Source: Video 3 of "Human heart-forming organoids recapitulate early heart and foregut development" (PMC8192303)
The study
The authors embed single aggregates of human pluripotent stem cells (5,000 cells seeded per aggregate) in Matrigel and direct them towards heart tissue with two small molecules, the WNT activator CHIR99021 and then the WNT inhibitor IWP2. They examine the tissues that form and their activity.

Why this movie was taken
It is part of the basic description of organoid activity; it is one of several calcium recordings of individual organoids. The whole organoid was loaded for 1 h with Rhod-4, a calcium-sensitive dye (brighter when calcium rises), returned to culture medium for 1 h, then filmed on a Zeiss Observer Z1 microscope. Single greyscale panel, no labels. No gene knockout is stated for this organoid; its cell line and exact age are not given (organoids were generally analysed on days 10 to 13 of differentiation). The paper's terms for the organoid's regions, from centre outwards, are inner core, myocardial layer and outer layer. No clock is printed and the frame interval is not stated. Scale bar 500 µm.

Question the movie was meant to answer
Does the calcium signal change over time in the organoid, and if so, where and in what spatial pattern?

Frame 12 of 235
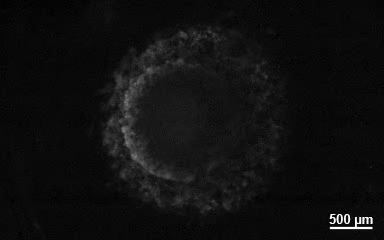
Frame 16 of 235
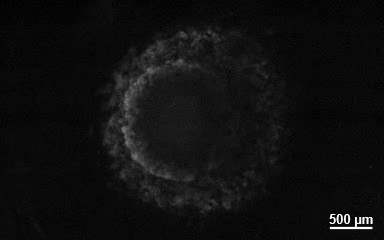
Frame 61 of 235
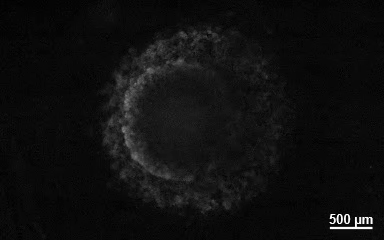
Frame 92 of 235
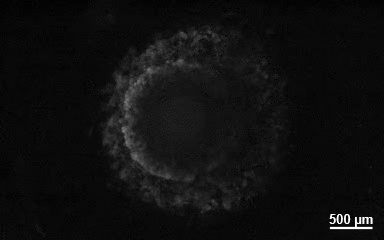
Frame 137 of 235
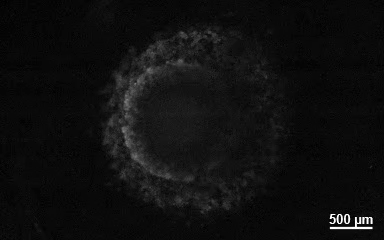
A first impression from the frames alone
The upper arm usually fails to rescue the missed beats, hinting at direction-dependent block. Seen: on skipped beats the upper arm still reaches the far side about 12 frames after the flank, yet the lower dim side stays dark. For the skips of 55, 100, 145 and 206, the region had then rested about 15 to 18 frames since its last firing. On other beats it fires again after 16 to 17 frames. It therefore should often have been excitable. Inference: entry from the far side may be weak or one-way. One-way block with slow conduction is a known ingredient of re-entry. Here no persistent rotation appears, perhaps because the estimated ring transit (about 12 frames for the upper arm plus 5 or more for the lower) exceeds the 15-frame period, so the source fires first.

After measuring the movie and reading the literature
Heart organoid patch may conduct only one way
In one beating heart organoid, a patch of muscle missed 5 of 15 beats arriving from one side and was not clearly rescued by the wave reaching its other side, although on 4 of 7 ordinary beats activity appeared to leave the patch across that same border.

First, what could not be tested: no pacing from either side and no voltage, so whether the border is truly one-way, and why, remains open.

A heart organoid is a ring of muscle round a core of other tissue. In this one every beat starts on the left flank and runs both ways. The lower arm must enter a dim patch at lower right; the upper arm takes the long way and reaches the same patch from above.

The flank beats 15 times; the patch has 11 peaks and misses five flank beats. The misses obey a clear rule on the lower side: block in 5 of 5 when the patch fired 9.2 frames or less before the lower arm, conduction in 9 of 9 at 10.1 or more, slower after short rest. That is Wenckebach-like and ordinary.

On 5 of 5 misses the upper arm still reaches the border, 13-14 frames after the flank, and gives no clear firing of the patch. It is not always a clean stop: a thin strip inside the border rises on 3 of 5, and on miss 209 the edge rises above noise and the next firing is early, so a late partial entry is possible there.

Was the patch ready? Partly. Two misses came after 15-17 frames, no more than the shortest interval at which the patch was seen to fire, so refractoriness could explain them. Three came after 19-22, where it does not easily (18 settings, no capture).

Does activity go out across the border? On 4 of 7 conducted beats the tissue just above it rises about four frames earlier than the upper arm alone brings it, in both the inner and the outer part of the ring. One more is partial and two show no lead. The lead is shallow and fades within a few pixels, where it meets the upper arm. So outward crossing is likely, not proven. Penetration by the failed lower arm leaves no calcium signal in the lower patch on 5 of 5 misses, but a purely electrical one cannot be excluded.

The first reader's idea that a long circuit prevents rotation is plausible: about 13.5 frames for the upper arm plus roughly 7 for the rest, against 15 (inference). Videos 2 and 6 show sustained circulation with no dropped beats, but frame rates are not stated.

The paper mentions only an initiation point for this movie, and the six figures opened show no calcium map. Rings of human heart cells with colliding or circulating waves and source-sink one-way block are known. This is a new case of a known kind, from five events in one organoid.

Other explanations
1. Concealed conduction by the failed lower arm leaves the patch refractory, with no asymmetric border. FOR: standard with Wenckebach block (established knowledge); slight entry-ROI shoulders; inner-rim rises of 4.3 and 3.9% on skips 103 and 149, just under the 4.5% null. AGAINST: 0.0% in the lower patch y150-170 after the lower arm on 5 of 5 skips, against 11.6-15.6% on conducted beats. A sub-calcium penetration is untestable. About 22%.
2. Plain refractoriness. FOR: skips 12 and 58 (15.4-17.4 frames against 15.2-16.0). AGAINST: 103, 149, 209 (18.8-22.4). About 13% as the whole explanation.
3. Two-way gap, the outward lead being light scatter, blur or an out-of-plane path. FOR: thick tissue, shallow lead, beat 118 is not in spatial order (122.6, 121.9, 121.4, 125.0). AGAINST: lead present in both inner and outer parts; beats 73 and 89 in order y148, y139, y133, y121; light above the border does not spill to y136-142 on 4 of 5 skips. About 12%.
4. Imaging artefact. AGAINST: no near-identical frames, 18 settings, neighbouring strip as positive control. About 3%.

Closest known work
Nearest, PMC7070090 (passages opened): hiPSC cardiomyocyte rings. Same: two arms from one site that meet and annihilate (described for its model), and circulating waves by calcium imaging. Differs: passages found report no dropped beats and no direction difference at a border.
PMC7031392 (passages opened): model of those circulating waves; cites unidirectional block and paroxysmal starting and stopping; no static one-way site in the passages.
PMC6946709 (passages opened): ring-shaped human tissues with re-entry; none found on a one-way border.
PMC5874259 (passages opened): source-sink mismatch gives rate-dependent unidirectional block in infarct border zones.
Left as new: only a measured example, 5 misses in 1 self-organised heart organoid, of entry failure from one side with apparent outward crossing. Searches 20-23, 26-29, 32, 33 otherwise read as titles and openings only.

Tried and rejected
Rescue by the upper arm on late beats 42 and 193: rejected, the patch fired first. Peak counts at the junction were ambiguous; half-rise times and matched nulls used instead. Strip-wise activation times of a check too noisy. First Video 6 centre was off and gave a false discontinuity, fixed in a check. A retrograde sweep before beat 224 was not clear either way. The one-sided p=0.024 for conducted beats against skips (n=7 and 5, chosen after looking) is weak and no longer leaned on.

